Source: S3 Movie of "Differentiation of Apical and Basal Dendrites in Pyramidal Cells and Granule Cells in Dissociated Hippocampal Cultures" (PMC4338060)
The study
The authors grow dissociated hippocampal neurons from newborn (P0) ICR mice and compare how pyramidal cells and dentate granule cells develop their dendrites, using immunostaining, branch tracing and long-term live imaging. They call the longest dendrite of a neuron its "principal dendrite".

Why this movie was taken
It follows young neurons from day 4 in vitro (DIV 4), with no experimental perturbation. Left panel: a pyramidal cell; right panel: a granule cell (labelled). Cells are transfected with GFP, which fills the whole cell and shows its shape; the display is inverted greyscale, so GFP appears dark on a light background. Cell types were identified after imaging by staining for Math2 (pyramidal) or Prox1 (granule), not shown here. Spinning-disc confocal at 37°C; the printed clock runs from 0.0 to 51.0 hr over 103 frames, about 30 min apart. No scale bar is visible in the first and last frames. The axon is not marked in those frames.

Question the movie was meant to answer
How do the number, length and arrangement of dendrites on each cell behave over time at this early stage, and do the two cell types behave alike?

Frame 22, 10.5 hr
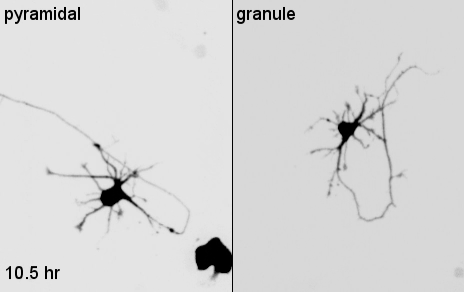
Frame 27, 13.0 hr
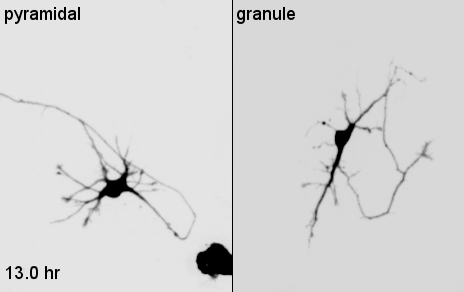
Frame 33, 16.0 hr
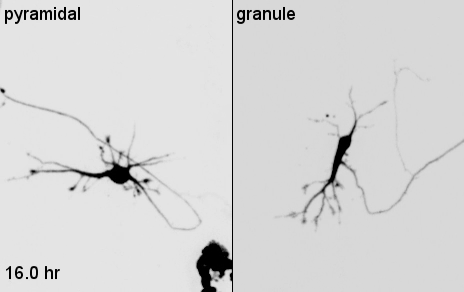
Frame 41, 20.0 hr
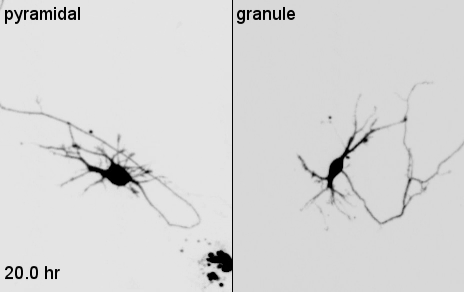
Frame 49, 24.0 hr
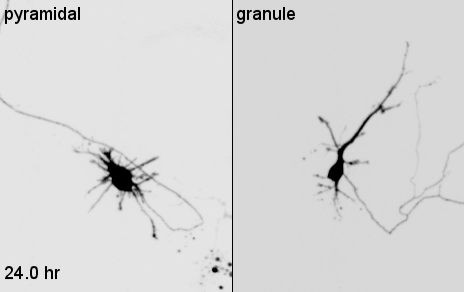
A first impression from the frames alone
The granule soma slides past its axon root, so the axon ends up opposite the principal dendrite. Seen: at 13-16 hr the axon leaves the principal dendrite's stem. From about 16 to 23 hr the soma moves into that declining stem while a new shaft grows from the other pole. The axon root barely moves. By 23-24 hr the cell has the usual granule layout, with one dendritic pole and the axon leaving the opposite side. Inference: the axon root may act as a fixed anchor and the soma may reposition around it, so axon-dendrite opposition would come from soma movement as well as from choice of dendrite. The soma moves away from the growing pole, which argues against simple pulling by the leading dendrite.

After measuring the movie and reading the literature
Cell body slides back to its axon's root
In one young cultured granule cell the cell body drew away from the root of its axon and then slid back about 40 micrometres, until the stem that had carried the axon was gone, but it stopped beside the root, and the axon came to lie opposite the main dendrite only about 18 hours later.

What could not be tested comes first: there is no second DIV 4 granule cell, no nuclear or initial-segment label, and no fixed mark on the dish. The result is one event in 1 of 3 filmed granule cells, and one of the others goes against generalising it.

The first reader saw something real but misread its outcome. The distance from the automatically tracked soma to the hand-read axon root falls from 44 px at 11 h to 8 px at 18.5 h, then holds at about one soma radius. Four thresholds agree within 1 px. Both points share a frame, so drift cannot cause it. Between 13 and 23 h the soma moves 38 px, roughly 30 µm, and the root about 10 px. Other structures also shift, so the root is steadier than the soma but not shown to be fixed.

The movement is a return leg: soma y was 175 at 0 h, 127 at 11 h and 176 at 22.5 h. Going up, the soma left a thin link to the axon elbow. A process sprouted there at about 9.5-11 h, and the link thickened into a stem shared by axon and dendrite. The soma then came back until that stem was gone. At 11-15 h it moved towards the growing lower dendrite, which fits pulling. At 17-22.5 h it kept going while the lower shaft shrank and an upper one grew, which does not fit pulling by the new dendrite. Cause is untested.

Two claims fail. The soma stops beside the root rather than passing it. At 23-24 h the axon is about 60° from the principal dendrite, not opposite; opposition (148-178°) comes at 41.5-47.5 h with the soma nearly still. The axon was also already on the far side at 3.5-8.5 h. Sliding ended the shared stem; it did not create opposition.

The fixed-anchor idea does not extend to S1, where soma and root move together by about 50 px. The S2 soma barely moves.

The paper reports dendrite replacement and Golgi relocation. Fig 5C shows this cell, without comment on the soma in the passages read. Fig 3A shows a granule cell whose axon does not appear opposite the dendrite. Soma translocation along a granule cell dendrite is known from slices (PMC5335612), and axon-carrying dendrites sprouting from the proximal axon precursor are known in culture (PMC11536041). What remains is their combination in one cell: a new case of a known kind.

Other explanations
1. Stage drift or cropping as the whole cause: against, the soma-root vector itself changes; 0.02. 2. Mainly root sliding or proximal-axon remodelling: some part (root moves about 10 px, elbow shifts and straightens), but the soma moves 38 px; 0.1. 3. Cytoplasm redistributes and only looks like a moving soma: the cell is elongated at 14-17 h and the nucleus is unlabelled, but the old soma site is a thin shaft by 22 h; 0.08. 4. Soma sliding creates axon-dendrite opposition: against in this cell, 60° at 23-24 h, opposition only after about 41 h with little soma shift, and the axon was already on the far side at 3.5-8.5 h; what sliding did do is end the shared stem (angle 2-12° to about 60°); 0.07. The late change looks like the dendrite and the root rearranging (inferred). 5. The axon root as a general fixed anchor: against, 1 of the 2 granule cells with a moving soma carries its root along; 0.1.

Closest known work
Nearest: PMC5335612 (opened, passages): time-lapse of postnatally generated granule cells in slices describes one example with gradual translocation of the soma along its primary dendrite to the first branch point. Same: a granule cell soma moving into a dendrite stem. Differs: slice, daily frames at 8-10 days after infection, no axon root described in the passages read. PMC11536041 (opened, passages): in hippocampal culture a collateral of the proximal axon precursor becomes the axon-carrying dendrite and the proximal part the stem dendrite, much like 9.5-16 h here; it also says mature neurons convert between the two forms with activity, citing Lehmann 2023 (preprint, not opened). Differs: no soma movement removing the stem in the passages read. PMC5561127 (abstract opening only): cell bodies move away from attached axon tips in zebrafish placode. Left as new: the axon root as landmark, and loss of an axon-carrying stem as the soma moves in, in one granule cell.

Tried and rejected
Background fiducials for drift: only moving blurred debris. Template tracking of elbow, distal axon, bead and branch: they disagree and the branch track slid, so no drift correction was made; the soma-root vector was used. An anchored root in S1: measured and came out against; the automatic axon x position there was noisy and was not used. Pyramidal panel of S3 viewed: axon loop stays lower right while the soma wanders, but the root was not measured, so it is not counted. Eight literature searches for axon origin shifted by soma movement, plus one more, gave no direct match; they cover titles and abstracts only.

